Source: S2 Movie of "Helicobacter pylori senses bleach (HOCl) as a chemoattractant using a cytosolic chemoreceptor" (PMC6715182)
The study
The authors test which chemicals are sensed by the cytosolic chemoreceptor TlpD, using purified signalling proteins and films of swimming bacteria, wild type and chemotaxis mutants.

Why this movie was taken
It is one of a set comparing swimming in different solutions. Wild-type H. pylori, strain G27, grown in liquid culture, were mixed with an equal volume of treatment solution to give 1 mM urea in PBS buffer (pH 7), put on a slide under a coverslip and imaged at once. Urea is a reference compound; the solution is uniform, with no point source. Single panel, greyscale transmitted light (the methods say brightfield), no fluorescent marker, 20× objective, 37 °C. The methods give 30 s videos at 25 frames per second, but the file seems to hold each frame about twice, so the playback speed and the length of the excerpt are unsure. No clock. Scale bar 100 µm (printed "100 uM").

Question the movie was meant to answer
How do wild-type bacteria swim in urea, in particular their paths and how often they reverse direction?

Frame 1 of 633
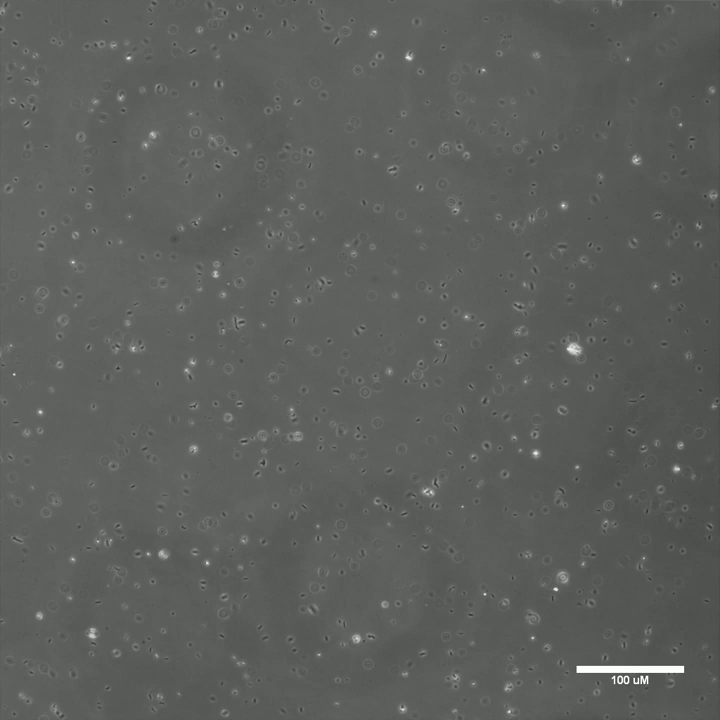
Each dark rod is a single *H. pylori*, a curved or helical bacterium a few micrometres long that is pushed by a bundle of sheathed flagella, usually at one pole. From other work, counterclockwise rotation of the flagella drives the cell forward and clockwise rotation backs it up. The chemoreceptors TlpA, TlpB, TlpC (membrane-bound) and TlpD (cytosolic) control the kinase CheA through coupling proteins. CheA phosphorylates CheY, and CheY-P at the flagellar motor promotes reversal. An attractant lowers CheA activity, so runs lengthen, while a repellent raises it. Urea is a known attractant, sensed mainly by TlpB, and the cell's urease also splits it into ammonia and CO2. Because urea is uniform here, the cells have no gradient to climb, and the readout is how often each one reverses.

Hundreds of cells are spread singly through the film with no gathering point, as expected without a source. Sharp rods lie near the focal plane and in many orientations, while faint rings are probably cells above or below it, so the population occupies some depth and swimmers may pass out of view. The few bright, irregular bodies are probably clumps, or dead or coccoid cells. A single frame cannot show who is swimming or reversing.

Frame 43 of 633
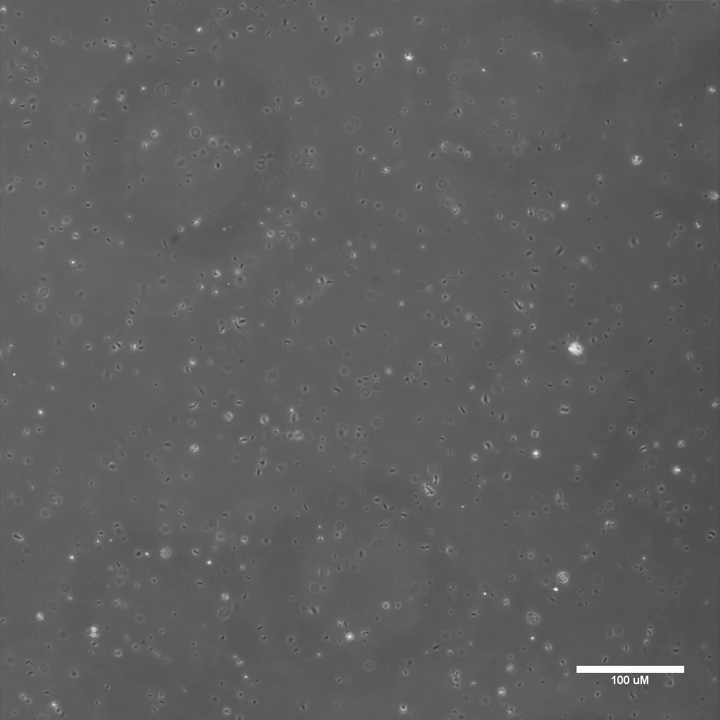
The population is a mix of fast free swimmers and nearly stationary bacteria, and single cells both run and reverse. Toward the upper left, a sharp rod runs about 45 µm in a nearly straight line with its long axis along the path, stops around frame 31, then swims back along the same line without turning its body round. Just beyond the largest clump, another rod advances about 18 µm and then backs up past its start. A flagellar motor switch, promoted by CheY-P, is the likely cause of both reversals; a U-turn would have swung the body axis.

If the file spans the full 30 s recording, the first cell swims at roughly 35 µm/s, plausible for *H. pylori* at 37 °C. If each new image were only 1/25 s apart it would be about 80 µm/s, which is too fast, so I would use the longer timing.

Many rods and most bright bodies hardly move, so bulk flow is unlikely and these cells are probably stuck to the glass, paused or non-motile. One out-of-focus body in the lower-middle film shifts about 15 µm without doubling back. Two reversals show that switching occurs in urea, but give no rate.

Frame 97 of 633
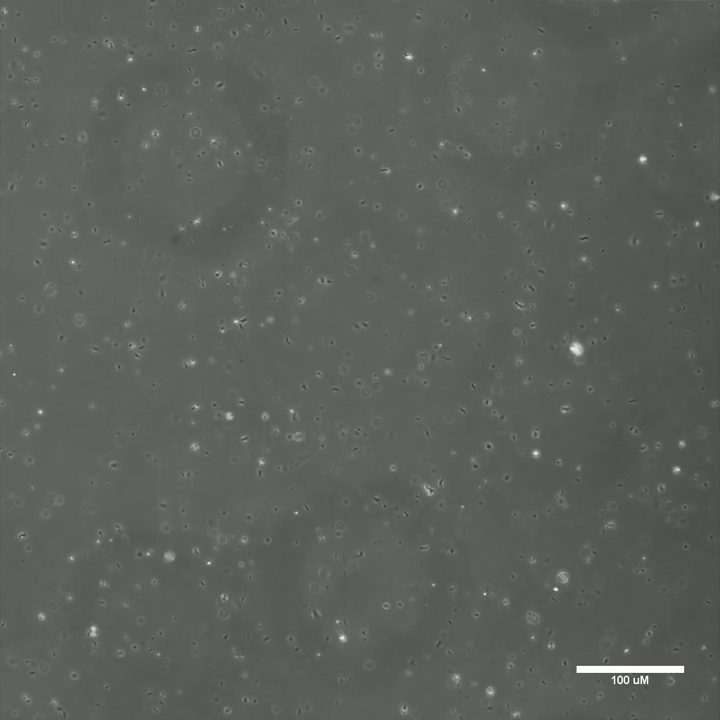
The free bacteria make very long runs in urea. One sharp rod starts below and right of centre and swims about 155 µm across the film on a gently curved path, its axis along its travel throughout, as expected from steady flagellar thrust with low CheY-P. The rod that reversed earlier at upper left runs about 80 µm down the film, then reverses again around frame 83 and retraces some 30 µm. Its two reversals are about 2.5 s apart on the 30 s timing, against a mean interval of about 0.3 s reported for another strain without urea [PMC7834020]. Long intervals fit an attractant lowering CheA activity, but one cell is not a rate.

The clump near the lower edge shifts about 7 µm, while a bright body near the upper right moves about 6 µm the opposite way. Such unequal, opposed shifts argue against flow; attached swimmers or collisions with passing cells probably move them.

Left of centre, two rods stay in a V while a body at its apex turns bright from mid-interval. That cell has probably tilted or changed depth in place, so staying put does not prove a cell non-motile. The population stays evenly spread.

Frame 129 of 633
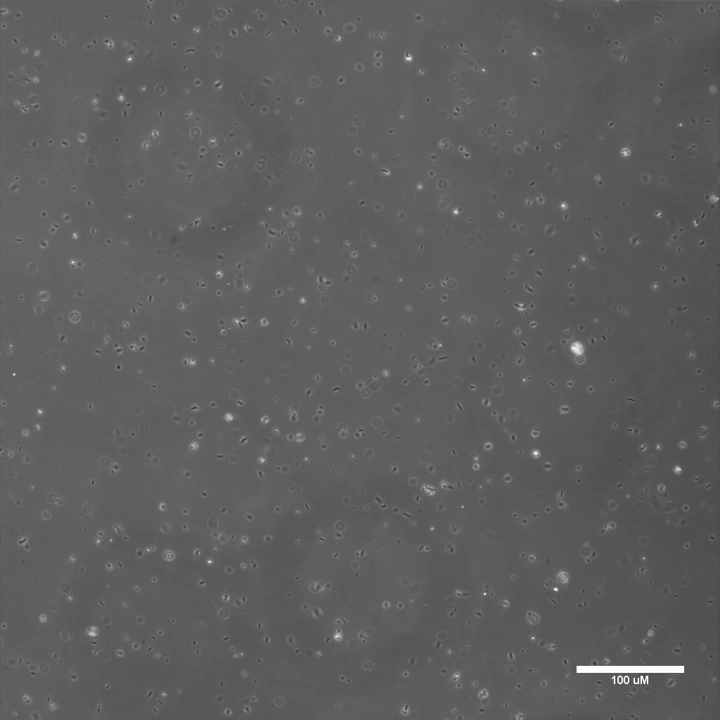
Cells swim fast, and at least two now reverse in clear view. Near the top, right of centre, a sharp rod travels about 35 µm, stops around frame 123 and backs up along the same line; it had also turned back just before this interval, so its two reversals are roughly 1.3 s apart on the 30 s timing. Toward the upper left, another rod comes in along a straight path, reverses around frame 107 and retraces about 20 µm. Their axes stay aligned with the path through the turn, which a flagellar motor switch promoted by CheY-P would produce and Brownian rotation would not.

Other cells only run: one covers about 80 µm on a curved path across the left of the film. Swimming close to glass bends paths in *H. pylori* [PMC7834020], so such arcs are probably steady runs near a surface rather than steering.

The bright body near the upper right travels about 17 µm in uneven steps, away from its previous shift, while the largest clump barely moves. That favours a motile cell or a clump carrying swimmers over flow. Reversals and long runs therefore coexist in uniform urea.

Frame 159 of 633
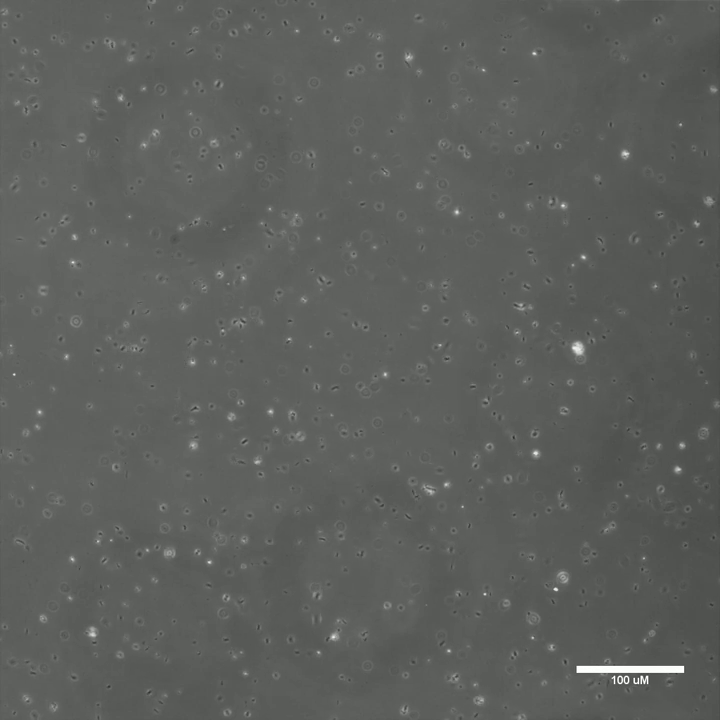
The bacteria show both kinds of swimming here: uninterrupted runs and repeated reversals. A sharp rod leaves the neighbourhood of the rod group below centre and swims about 70 µm down the film with its axis along its path, as steady thrust with low CheY-P would produce.

By contrast, a rod in the upper-left film shuttles. It travels about 15 µm, backs up around frame 145, then turns back again around frame 155, keeping its axis close to the line of travel. Near the lower right, another rod also approaches, stops around frame 143 and withdraws over a dozen micrometres. Body alignment through these turns makes motor switching more likely than rotation of the whole cell. The shuttling cell's turns are about half a second apart on the 30 s timing, so under the same urea concentration some cells switch often while others do not. CheY-P may differ between cells, or fluctuate in time; the movie cannot separate these.

The bright body near the upper right has almost stopped, and the largest clump and many rods stay put, so flow remains unlikely.

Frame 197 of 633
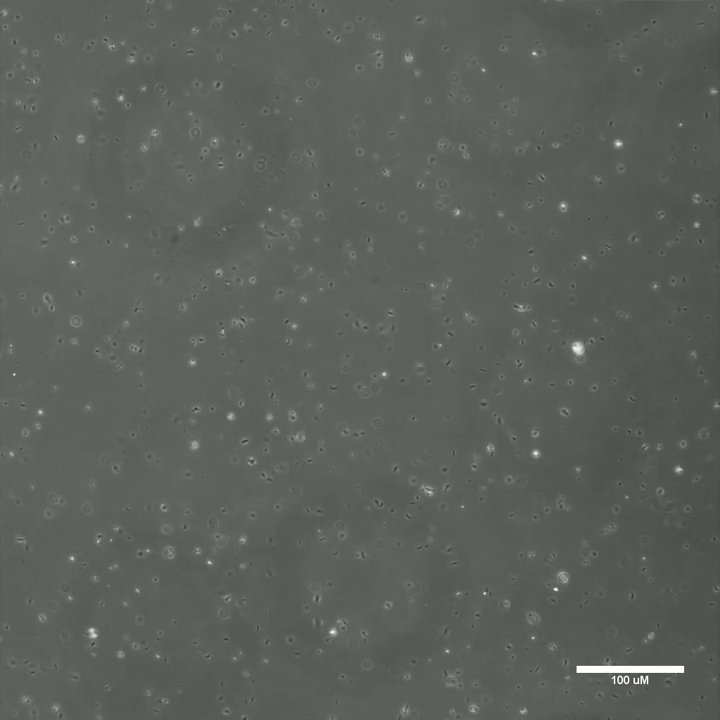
Free cells run far while one keeps reversing. A rod at lower left swims about 105 µm toward the top of the film, and another covers about 83 µm near the top edge, both with the axis along a smooth path and no stop, as expected while CheY-P at the motor is low. In the upper-left film, probably the same rod that shuttled earlier advances about 23 µm, stops around frame 193 and starts back. Its axis does not swing, so this is again better explained by a CheY-P-promoted motor switch than by a turn.

Near the upper right, the bright body drifts about 5 µm sideways, then turns almost at right angles and covers roughly 10 µm away from the largest clump. A clump towed by attached swimmers, or pushed by passing ones, could do this. It moves more slowly than free cells and does not retrace its path, so its bend says nothing about reversal. The largest clump stays put, which argues against flow.

The even population spread still fits uniform urea.

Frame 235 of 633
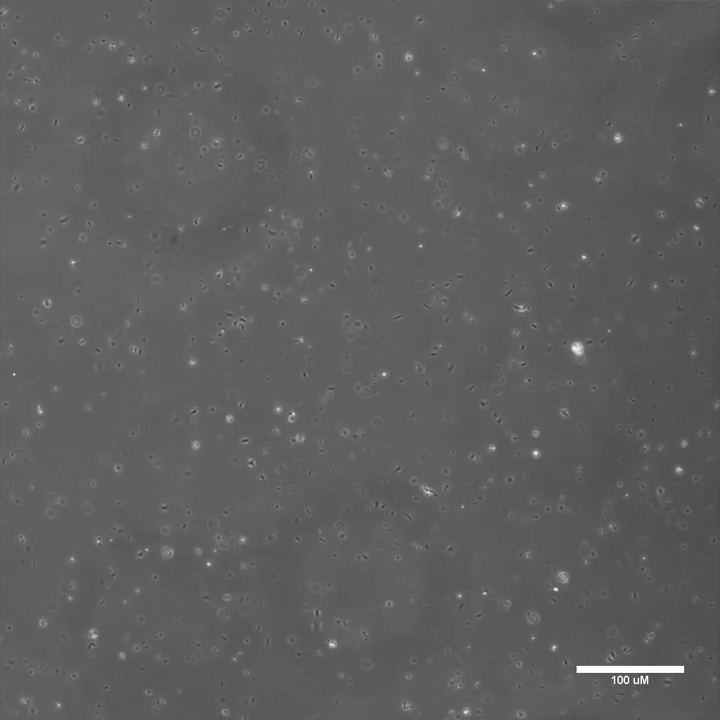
The fastest cells cross much of the film in this interval: two sharp rods each cover about 90 µm on smooth paths with the body axis along the travel, as steady thrust with low CheY-P would produce. Reversals continue beside them. Near the right edge, a rod swims in over about 30 µm, stops around frame 201 and backs up along the same line for some 20 µm. Below and left of centre, another slows, stops around frame 231 and begins to retrace. Both are likely CheY-P-promoted motor switches.

Left of centre, a bright body shifts about 5 µm toward the lower left, hesitates, then returns along roughly the same line and ends about 10 µm beyond its start. It moves much more slowly than the free rods and is probably a clump with attached swimmers, so its retracing is weaker evidence of a switch.

The upper-right body continues about 6 µm in the first half, then stalls. The one near the lower edge wanders about 11 µm the opposite way. These independent movements still argue against flow, and the population shows no collective change in the uniform urea.

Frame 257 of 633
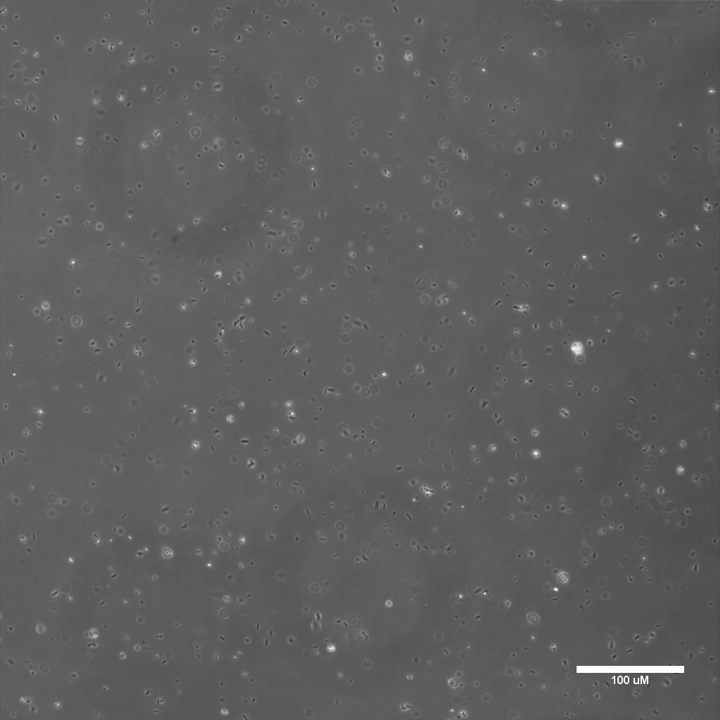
A single sharp rod near the right edge now shuttles along one line: it turns around frame 235, swims down about 20 µm as it blurs, then reverses again around frame 249. Its axis stays close to the path, so a CheY-P-promoted motor switch probably causes each turn. The blur at the far end suggests a change of depth, which hides its exact stopping point. Other cells pass through without switching: one rod runs about 60 µm along the top to the right margin, and a second covers nearly 50 µm.

Left of centre, the bright body keeps its return direction for about 11 µm in fairly even steps until it nearly meets a neighbour that has hardly moved. Such persistence is more than Brownian motion would be likely to give, so flagellar thrust probably drives it.

Near the upper right, a bright body moves about 5 µm toward the largest clump. If this is the body that moved away and stalled, it has backed up, but changing pull from attached cells could look the same.

The spread remains even, as expected in uniform urea.

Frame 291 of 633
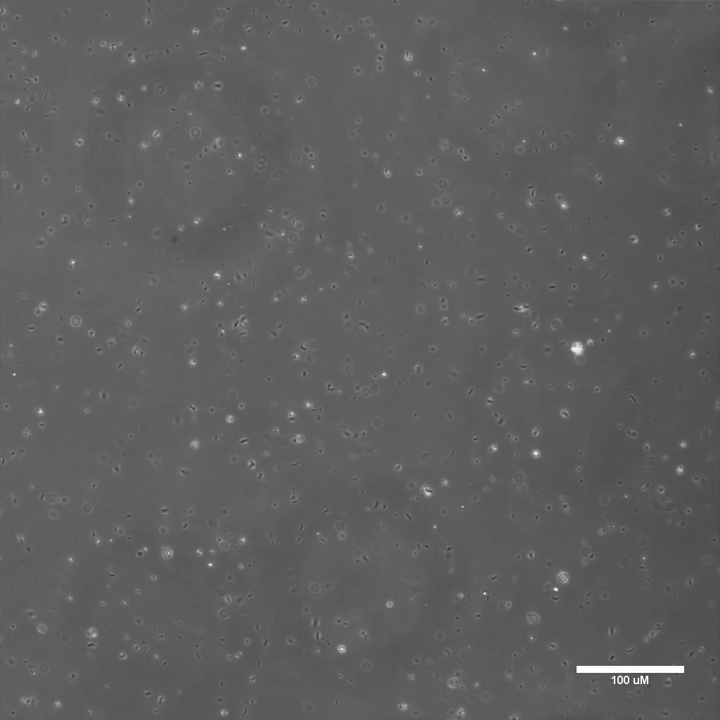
Reversing and running cells continue side by side. The rod near the right edge turns again around frame 263, reversing for at least the third time on the same line about 0.7 s after its previous turn on the 30 s timing. Above and slightly left of the largest clump, another sharp rod advances about 20 µm, stops around frame 283 and backs away with its axis near the path. Both fit CheY-P-promoted motor switches. A different rod, left of centre, runs about 60 µm without stopping, as expected while CheY-P is low.

The bright body left of centre covers about 17 µm in small, even steps past a neighbour that hardly moves. That is roughly 11 µm/s, well below the free rods, which fits a clump or a burdened cell driven by flagella.

The clump near the lower edge stays put at first, then moves about 10 µm, probably towed by attached swimmers. Near the upper right, the bright body barely shifts. The even spread persists. One film cannot show a urea effect, but it clearly contains both switching and non-switching swimmers.

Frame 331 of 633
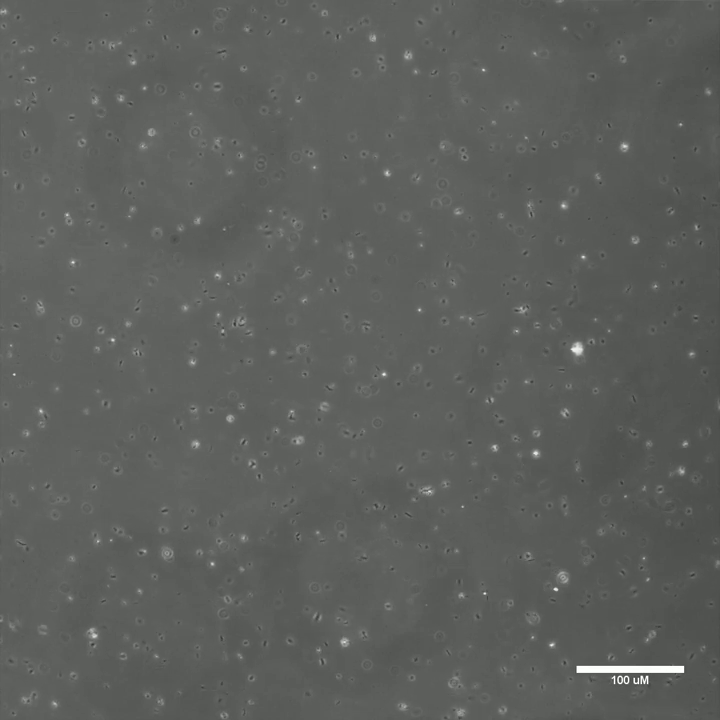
A sharp rod above the largest clump, probably the one that reversed there before, swims out of focus, turns around frame 323 and comes back along the same line, with legs of roughly 15 µm. That retracing fits a CheY-P-promoted motor switch, with some change of depth during the outward leg. Elsewhere single rods run 50 to 60 µm on smooth paths without stopping, so low CheY-P runs remain common.

The clump near the lower edge travels about 9 µm sideways, stalls, then returns about 9 µm on a path angled roughly 45° from its outward track. Switching in attached swimmers could pull it back, but reorientation, a second cell taking over or collisions could look the same, so it is poorer evidence than a single rod retracing.

The runner left of centre covers another 15 µm or so without turning back and spreads into a ring as it leaves focus.

The group of rods below centre holds its place but opens from a compact patch into an elongated row, so its cells are probably attached and rotating together. The even spread persists.

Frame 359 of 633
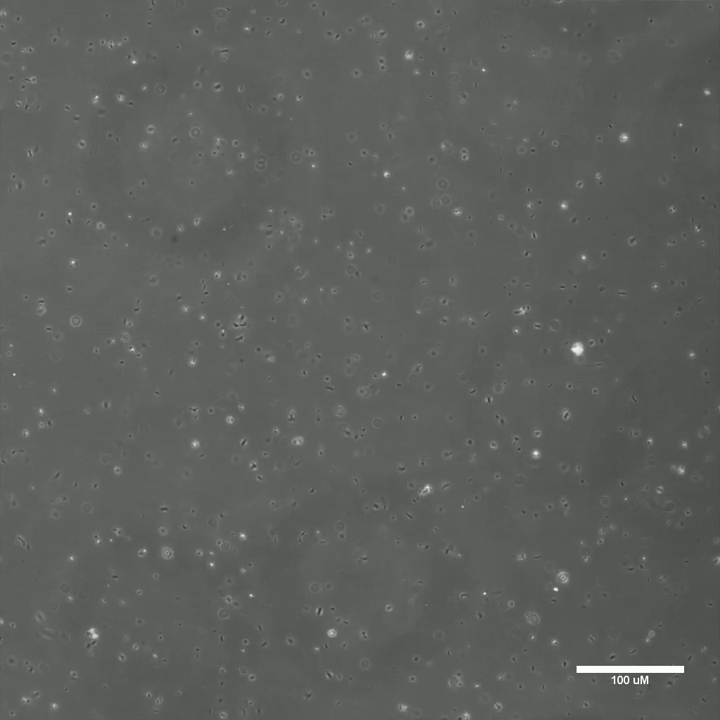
The same rod above the largest clump reverses again around frame 336, about 0.6 s after its last turn on the 30 s timing, and near the top of the film another rod advances about 16 µm, stops around frame 343 and backs off. CheY-P-promoted switching is the likely cause of both. Meanwhile three other rods run 60 to 75 µm in straight or gently curved paths without a stop, one of them climbing through the film below the largest clump. In uniform urea, then, uninterrupted runs cover far more distance than reversing cells do.

The runner left of centre covers another 15 µm or so as its ring widens and fades, probably leaving the focal plane. The clump near the lower edge also travels about 15 µm toward the upper left, farther than either earlier leg, probably still towed.

Near the upper right, the bright body barely shifts at first, then moves about 8 µm away from the largest clump. It has gone away, back and away again, but changing pull from attached cells remains the simpler reading for a clump.

The rod group below centre compacts and tilts without leaving its site, supporting attachment with rotation.

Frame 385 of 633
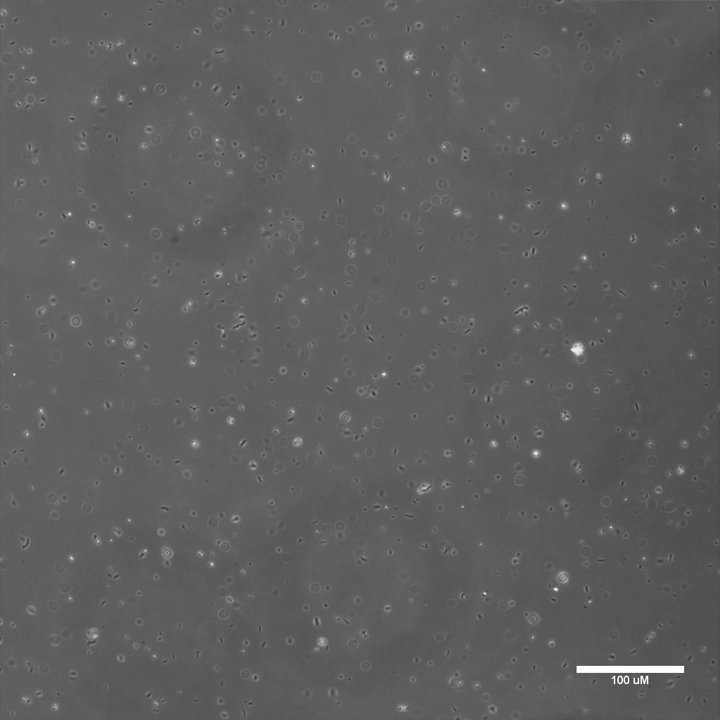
A long run and a clean reversal happen together. The rod that was climbing through the film below the largest clump swims another 75 µm or so on a smooth path without stopping, as expected while CheY-P stays low. Below centre, a second rod comes down a straight line, stops around frame 373 and backs up more than 10 µm with its axis unchanged, more slowly than it came. From other work, *H. pylori* swims slower when its flagella rotate clockwise [PMC7834020], so a forward run ending in a CheY-P-promoted switch would fit, though the flagella cannot be seen.

The clump near the lower edge first moves about 7 µm sideways, then about 9 µm downward, without retracing its recent path. Attached swimmers are probably reorienting or pulling at different times, which weakens it as a reversal candidate. The former runner left of centre slows and bends as a faint ring, and the upper-right body barely moves.

Many stationary bodies sharpen together at the last frame, an encoding refresh, so these late rings are not evidence of swimming in depth. The even spread persists.

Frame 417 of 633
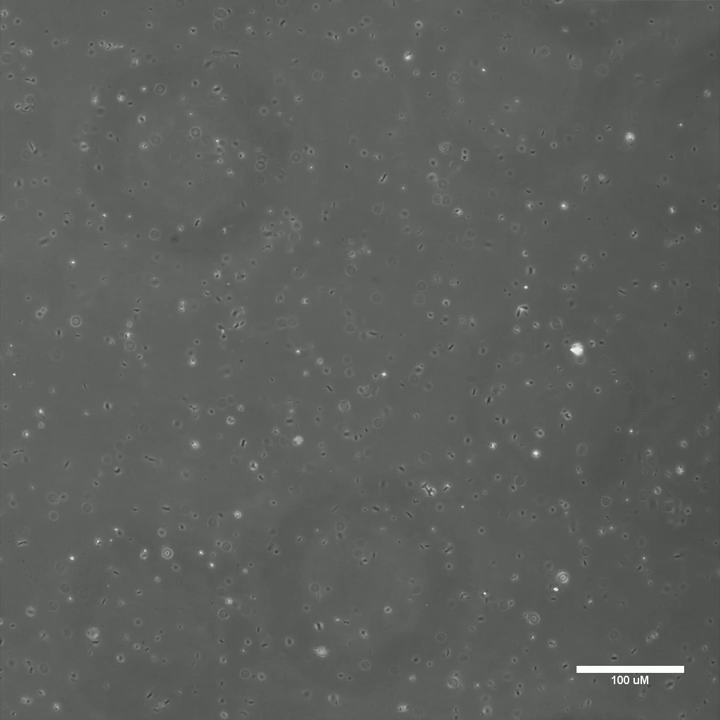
One bacterium completes an exceptionally long run. The rod that has been climbing below the largest clump swims another 85 µm, curving past the lower side of the clump, for well over 200 µm since I first followed it and about 4 s on the 30 s timing. It never stops, which is the clearest sign here of a motor with little CheY-P. Its curve may come from swimming near a surface. Beyond the clump's upper left, a blurred rod instead goes about 15 µm one way and turns back around frame 407, so switching has not stopped.

The rod group below centre turns as a unit. Its long axis swings through horizontal to the opposite tilt, then the rods splay apart while the group shifts only about 5 µm. This is opposite to its slow tilting of the last two intervals. Flagella of attached cells pushing off-centre could exert such torque, and a motor switch could flip it, but so could different cells taking over.

The clump near the lower edge continues downward for about 8 µm, fastest early, and the upper-right body drifts only 3 to 4 µm. The population stays evenly spread.

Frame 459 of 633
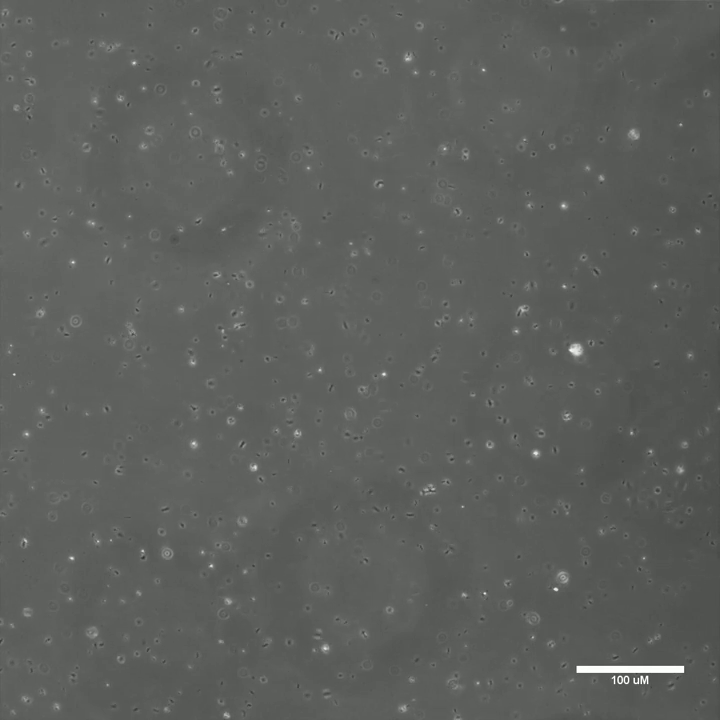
Free rods again make the long runs. One swims about 110 µm upward past the rod group below centre without stopping, as expected with low CheY-P. Near the top of the film, another arrives after running nearly 70 µm, stops around frame 447 and backs off along a similar line for over 20 µm, a likely CheY-P-promoted motor switch after an unusually long run.

Just below centre, a large ring-shaped body, continuous with the earlier runner from left of centre, moves about 6 µm toward the upper left, pauses, then returns along nearly the same diagonal for about 14 µm. The long return favours flagellar thrust over Brownian motion, but at around 10 µm/s and with a ring wider than most single cells it is probably a clump, so it is a weaker reversal than the rod's.

To its lower left, a bright body holds still for the first half, then moves about 6 µm upward as its image tightens, so it probably began to be driven while changing depth. The clump near the lower edge stops descending and shifts back only about 5 µm. The rod group keeps compacting and reopening at its site, supporting attachment with rotation.

